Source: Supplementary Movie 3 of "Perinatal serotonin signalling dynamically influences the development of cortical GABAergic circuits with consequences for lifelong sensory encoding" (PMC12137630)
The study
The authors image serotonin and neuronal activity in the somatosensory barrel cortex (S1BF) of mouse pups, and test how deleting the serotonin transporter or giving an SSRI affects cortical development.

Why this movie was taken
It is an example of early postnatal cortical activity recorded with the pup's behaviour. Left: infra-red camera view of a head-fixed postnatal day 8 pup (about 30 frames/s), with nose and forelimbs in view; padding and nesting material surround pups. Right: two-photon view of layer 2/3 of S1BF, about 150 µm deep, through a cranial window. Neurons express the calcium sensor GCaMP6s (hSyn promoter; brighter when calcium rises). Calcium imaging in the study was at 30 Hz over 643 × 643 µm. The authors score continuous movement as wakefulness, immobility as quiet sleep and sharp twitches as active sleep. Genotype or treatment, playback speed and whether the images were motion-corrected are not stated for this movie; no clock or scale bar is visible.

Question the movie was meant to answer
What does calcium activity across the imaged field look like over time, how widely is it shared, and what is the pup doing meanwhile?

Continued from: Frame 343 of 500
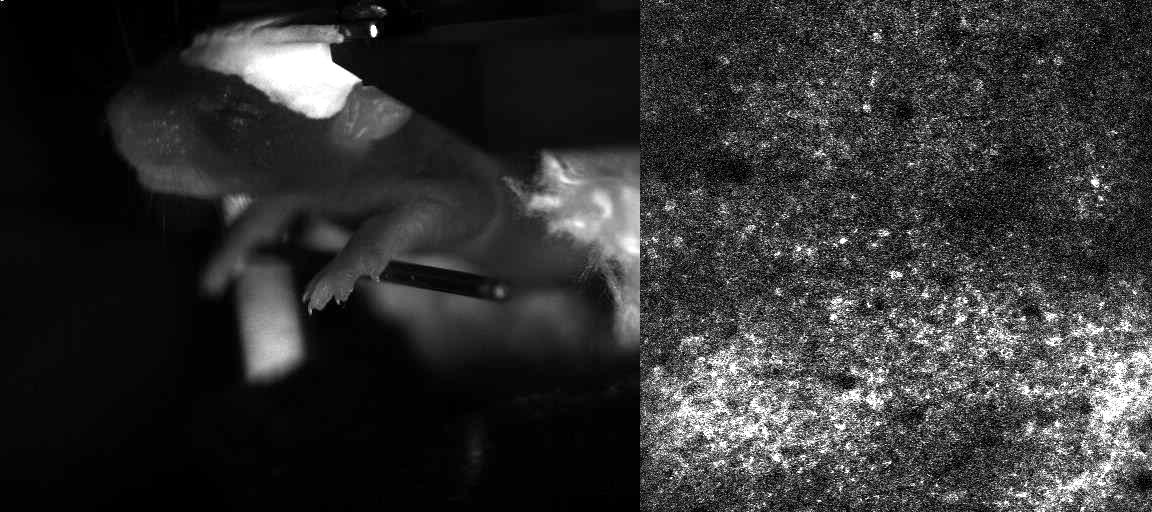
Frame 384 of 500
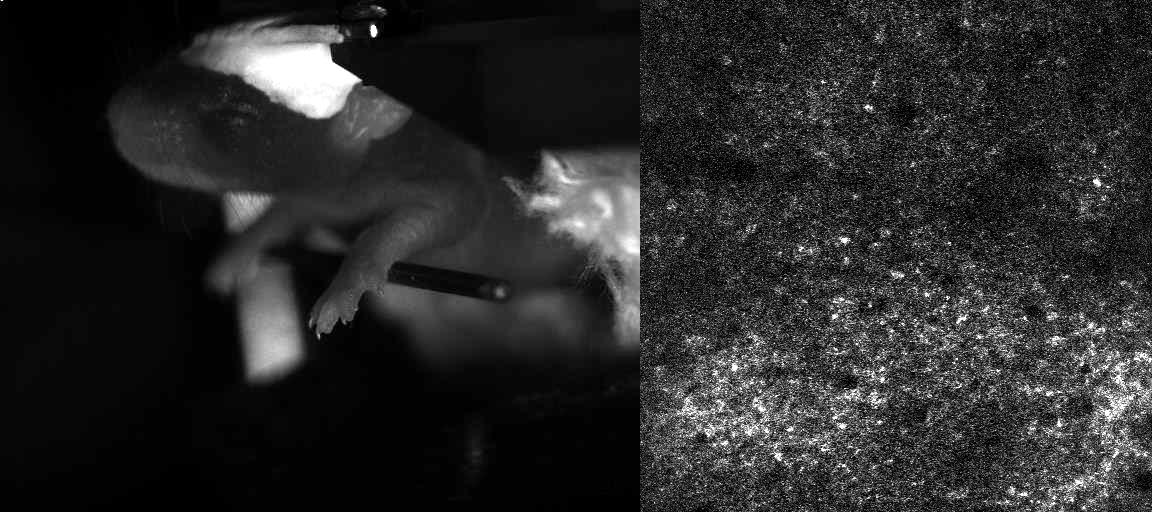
Layer 2/3 is still winding down: the edge hot spot, central patch and corner ensemble all lose calcium together. GCaMP6s thins progressively from 343 to 384, first exposing grains in the central patch and then breaking up the saturated corner. The weak late rise in the formerly quiet tissue crests at about 350–360 and then joins the decline, so recruitment has ended everywhere. The smooth, shared fall without a rebound suggests that excitatory drive has dropped in every territory and calcium is mainly being cleared, although sparse residual firing could hide within it.

The pup is not fully still. Its near paw shifts by 357 and then rests over the rod, while the far forelimb makes smaller excursions. The lower snout outline bulges at 357 and 370 and smooths between, so repeated mouth movement is likely. Movement alone is therefore not enough to re-ignite this part of cortex.

The brightest isolated cells in the quiet tissue persist, weakening my suggestion of brief individual firing. One has been equally bright since the start, fitting high resting fluorescence; others were dim then, so calcium sustained after the event fits them better.

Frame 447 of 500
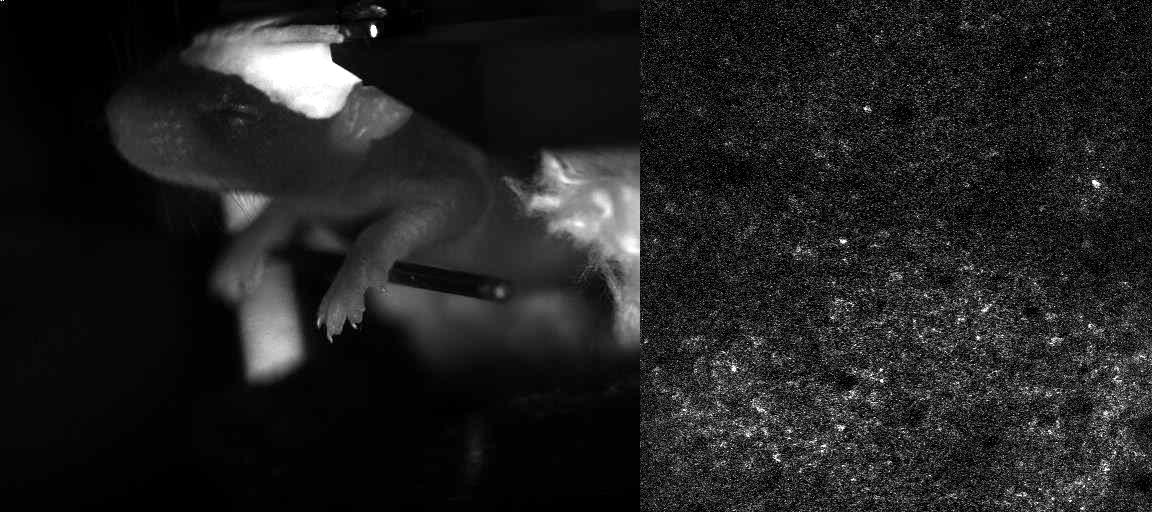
Layer 2/3 is returning toward its quiet state, with no territory recruited or re-ignited. GCaMP6s falls smoothly from frame 384 to 447 in the edge hot spot, the central patch and the corner ensemble. The diffuse neuropil signal is lost first, leaving faint grain and a few soma-sized spots where the ensembles had been. The absence of any rebound suggests that synchronous input has stopped and calcium is being cleared. The strong territories had lost half of their elevated signal within about 55 frames, just under two seconds at 30 Hz. In the study's active-sleep movie of apparently the same field, isolated local patches halve over a similar number of frames. Clearance and slow sensor decay can therefore account for this fade if both play at the same rate, and lingering firing is possible but not required. The brightest isolated cells hold nearly steady while their surroundings dim, further favouring high resting fluorescence in some and sustained calcium in others.

The pup has largely settled: both forelimbs stay in nearly the same pose, with only small paw shifts and no paddling strokes. Low movement and low activity now coincide, but the decline began earlier, amid limb movement, so stillness did not simply cause it. This could be quiet wakefulness or the start of quiet sleep.

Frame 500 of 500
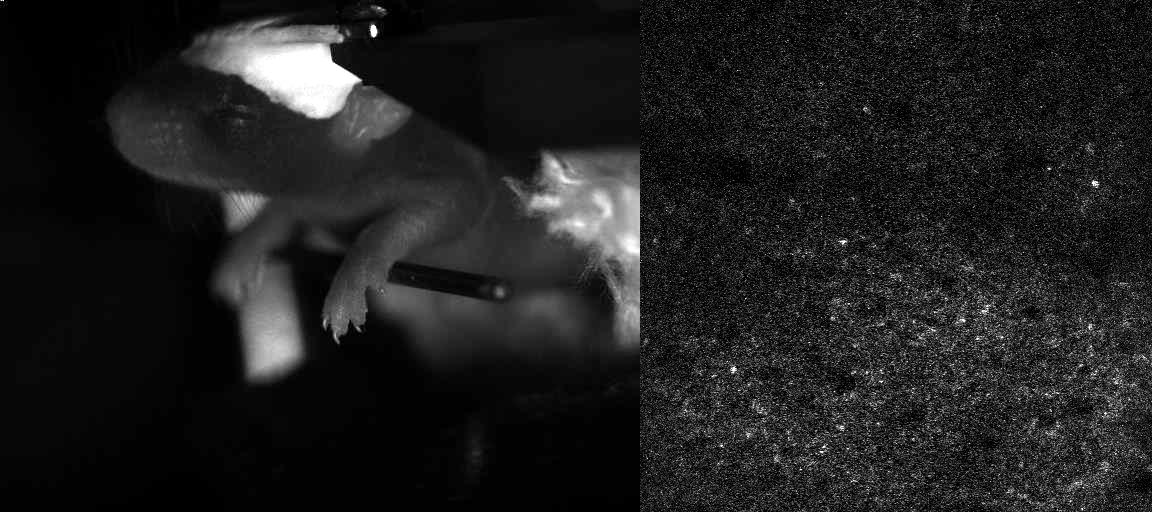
Layer 2/3 is in the slow tail of its recovery: calcium keeps draining from the recently active territories until the last moments, when a very faint new rise begins. GCaMP6s fades gradually in the edge territory and the corner ensemble, whose remaining bright grains thin out, while the central patch keeps a faint, grainy glow. From about frame 490 the corner ensemble's former extension and the adjoining part of the central patch gain several percent as the edge territory still dims, so this is not a global brightness change. It may be weak fresh input, but the movie ends before it develops. Slow clearance, weak residual firing or uneven resting fluorescence could each leave the rest of the remnant. A few compact bright spots hold steady or fade slowly as their surroundings dim, fitting sustained calcium or stable fluorescence better than new spiking.

The pup holds both forelimbs in nearly the same pose, with only slight adjustments of the near paw. The last of these, around 495, follows the start of the faint rise, and quiet wakefulness still cannot be separated from early quiet sleep.

Across the movie, activity built up in column-scale patches that partly merged until about nine-tenths of the field had been raised at once. Movement accompanied most onsets, but its timing varied and later movement did not restart the activity, so their causal link remains open.

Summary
Layer 2/3 of this pup's barrel cortex went from near silence, through successive local ensembles that merged into a very widely shared event, and back to quiet. GCaMP6s reports spiking-related calcium with a slow decay, so the glow outlasts firing. Thalamic input amplified by local connections probably drives such events, though neither was recorded. One patch, nearly 200 µm across, lit from frames 16–20, and a second climbed steeply from 64. They spread toward each other around a dim gap, so that by 105 nearly 80% of the field was at least 50% above its opening level. A third territory began at about 135, and the first patch and its surroundings re-ignited at 187–188. Fresh tissue ignited at 252, a corner ensemble followed at 259, and that ensemble's neighbour joined at 295–313, when about 90% of the field was raised. A weak last rise reached the quiet tissue by 350 as the rest faded, leaving a faint remnant and the hint of a new rise at 490–500. If playback is real time at 30 frames/s, everything took about 17 seconds. The pup paddled its forelimbs for much of the active period and had largely settled from about 380.

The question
The movie answers most of it. Activity is patchy at onset and prolonged. Of roughly 800 soma-sized sites, about 15% were raised by half at frame 35, 80% at 105 and 93% at 313, although surrounding neuropil inflates such counts. This fits the authors' caption, high-synchronicity (H-) events during wakefulness; in developing visual cortex, H-events are those recruiting over 80% of cells (PMC6775252). In their active-sleep movie, apparently the same field, the same measure never exceeds about 43% of the area. Territories differ greatly in strength and timing, so wide sharing does not mean uniform firing.

Repeated strokes favour wakefulness, as the caption states. Limb movement preceded or accompanied most onsets (8–13 before the first patch, 293–297 with the corner's neighbour). However, the new territory at 252 began before the near paw lifted, the first patch re-brightened at 73 before the far limb moved, and movement at 330–370 re-ignited nothing. In rats of postnatal days 8–10, forelimb motor cortex responds to twitches but not to wake movements (PMC6320070), so limb feedback is not a safe explanation. Causality stays open, as does the final state: quiet wakefulness or early quiet sleep. The display saturated, and one pup cannot show treatment effects.

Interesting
First, ensembles look diffuse as they switch on and fade into bright, soma-sized spots (95 versus 218). Cell bodies rise along with their surroundings but keep more of their signal: in the second patch about three-quarters of the rise remained at 187, against about half in neuropil. Slower somatic clearance or residual spiking could explain this. I am fairly sure of the pattern, less of its size because the core was saturated, and unsure of the cause. Soma-targeted GCaMP plus imaging of thalamic axons would test it.

Second, part of the tissue between the first two patches barely changed while its surroundings activated (81–300), then rose slowly by about a third by 350. It could be a weakly driven column or one held down by inhibition until late. The pattern is clear, the mechanism a guess, and tissue shift may add to the late rise. One could map columns by single-whisker stimulation, image interneurons, and block GABA-A receptors locally.

Third, recruitment has two tempos. The first and third patches, the territory at 252, the corner and its neighbour each complete most of their rise in 10–14 frames. Tissue linking the first two patches instead fills in over more than 20 frames, later with distance from both. Synchronous thalamic input and horizontal spread could explain these respectively. My confidence is moderate for the pattern and low for the cause, because staggered input could mimic spread. Silencing thalamus or local excitatory cells during imaging would separate them.

